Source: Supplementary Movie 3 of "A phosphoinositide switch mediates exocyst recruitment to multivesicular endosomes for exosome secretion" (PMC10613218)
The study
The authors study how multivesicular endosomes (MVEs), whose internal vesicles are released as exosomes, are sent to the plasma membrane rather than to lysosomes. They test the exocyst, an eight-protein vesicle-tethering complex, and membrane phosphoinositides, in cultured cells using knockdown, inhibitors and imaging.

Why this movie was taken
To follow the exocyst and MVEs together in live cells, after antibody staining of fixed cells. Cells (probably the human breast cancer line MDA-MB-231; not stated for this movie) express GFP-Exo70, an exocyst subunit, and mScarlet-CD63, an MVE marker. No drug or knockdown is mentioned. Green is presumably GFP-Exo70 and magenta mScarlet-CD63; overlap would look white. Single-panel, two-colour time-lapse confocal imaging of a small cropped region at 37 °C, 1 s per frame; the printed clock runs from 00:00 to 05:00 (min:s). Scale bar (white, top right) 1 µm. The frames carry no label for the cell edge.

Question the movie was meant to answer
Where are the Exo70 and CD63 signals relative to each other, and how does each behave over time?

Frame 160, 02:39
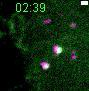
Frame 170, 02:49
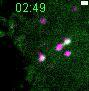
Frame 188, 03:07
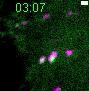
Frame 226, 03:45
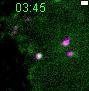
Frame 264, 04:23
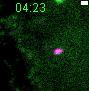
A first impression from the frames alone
An Exo70-rich body almost without CD63 separates from a CD63 compartment. By 03:17 an Exo70-rich, CD63-poor patch lies between the partner and the edge-side MVE. At 03:25 the Exo70 end again carries CD63. At 03:34 a distinct Exo70 body with hardly any CD63 stands apart from the CD63-rich partner and later moves toward the edge. The sequence could be membrane division into an Exo70-rich carrier and a CD63-rich remainder, a visit by a separate exocyst vesicle, or two bodies at different heights. An exocyst carrier budding from an MVE would be a different role from tethering whole MVEs.

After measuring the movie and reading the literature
Departing exocyst body still carries CD63
In the single separation examined, an exocyst-bearing body leaves its neighbour still carrying strong CD63, and only one second later, as it fades, does it look green; a delay between the two colour exposures plus loss of focus is the likeliest reason but is not proved.

The question is whether an exocyst-rich body without CD63 buds from a multivesicular endosome (MVE). The first reader saw frames about nine seconds apart; the frames between them change the reading. There is one such event, in one cell.

From 03:23 to 03:32 an Exo70-bright body (X) sits against a CD63-rich partner (P). At 03:33 the two are resolved: CD63 is 191 on X, 24 in the gap, 229 on P. So in this event X leaves with abundant CD63. A second later CD63 on X is 87 while Exo70 is 185, and by 03:35 both have nearly gone from that spot. The green body at 03:34 is real in the pixels, but CD63 falls after parting, as the body fades; P gains none. That argues against sorting at a neck. 

Why the green second? The tests that would settle it, a z-stack and the channel order, do not exist here. CD63 positions trail Exo70 by 0.22 s (0.15-0.28, 12 of 13 tracks positive), compatible with sequential 100-300 ms exposures. A body leaving focus should then flash green, and a similar body does so at 01:57 before recovering its CD63. But only 2 of 8 isolated rapid fades flash, the drop at 03:34 is larger than a linear fade predicts, and all frames 214-218 lie below the calibration line, although only 215 strongly so. Exposure delay is therefore shown in direction but not shown to be sufficient; axial colour offset or a separate vesicle may contribute. The 03:17 patch is ordinary after correction for faint CD63.

X probably predates the contact: a white dual-positive body moves alone near 02:09 and stands off its neighbour at 02:51. Continuity through the dim, crowded frames 192-198 is inferred.

A dim green spot then reaches the edge-side MVE by 03:37, which brightens in both colours and dims again at 03:48. Docking, fusion and refocusing cannot be told apart. 

Movie 4 contains CD63-poor Exo70 puncta but at 5 s steps cannot show origin; Movie 5 has no Exo70. The paper cites the movie for co-transport only; Fig. 4d ends at 100 s, and Supplementary Fig. 4 and Fig. 6 do not show parting. Contact and untethering of late endocytic organelles and Exo70 on Rab11 vesicles are known.

I conclude that two CD63-bearing bodies touched and parted (about 85%), and that the green second is probably an imaging effect (about 65%). An exocyst carrier leaving an MVE is possible but unsupported (about 8%).

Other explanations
(1) Membrane division into an Exo70-rich, CD63-poor carrier and a CD63-rich remainder: for, a link in both channels until 213, then parting; against, X leaves with CD63 at 191 and P gains none. About 0.05. Division of one MVE into two CD63-positive halves is not excluded by this, but the earlier stand-off at 02:51 makes it less likely. (2) A separate CD63-poor exocyst vesicle is seen at 215-218 while X leaves focus: for, such puncta occur in Movie 4, the authors expect non-MVE exocyst, 214-218 sit low, and most fades do not flash; against, the 215 spot lies about 2 px from X at 214 and keeps CD63 of 87. About 0.15. (3) X itself loses CD63 after parting: against, Exo70 falls too one frame later and X is not at the edge. About 0.05. (4) Axial chromatic offset without exposure delay: would also give a colour change on one direction of focus loss, and could explain why only 2 of 8 fades flash; untestable in single-plane data. About 0.10.

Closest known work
Nearest opened: PMC10613218 (source): same movie, reports Exo70/CD63 co-transport; the parting and the green second are not mentioned. PMC6277416 (opened, passages): EXO70 and other subunits arrive with Rab11 vesicles at the plasma membrane; the same protein on non-MVE carriers, no origin from an MVE. PMC8186482 (opened, passages): late endosomes and lysosomes tether, exchange and untether; the same kind of contact, no exocyst. PMC8353527 and PMC9108610 (abstracts only): endosomal carrier scission, no exocyst leaving a CD63 compartment. Left as new: nothing established; only the unproved carrier reading.

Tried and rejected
Raw CD63/Exo70 ratio as proof of a lasting CD63-poor state: near 0.45 for 215-218, but clipping of faint CD63 accounts for 217 and most of 216. Frame 198 as CD63-poor: ordinary, and 199 shows CD63 193 at (45,55). CD63 transfer to P: no rise. Fusion of X with E: E dims again at 229 (CD63 116 to 45), so refocusing fits equally well. Exposure delay as a sufficient cause: not shown, since 6 of 8 isolated rapid fades do not flash green. Movie 4 as a repeat: its 5 s steps and TIRF prevent tracing.

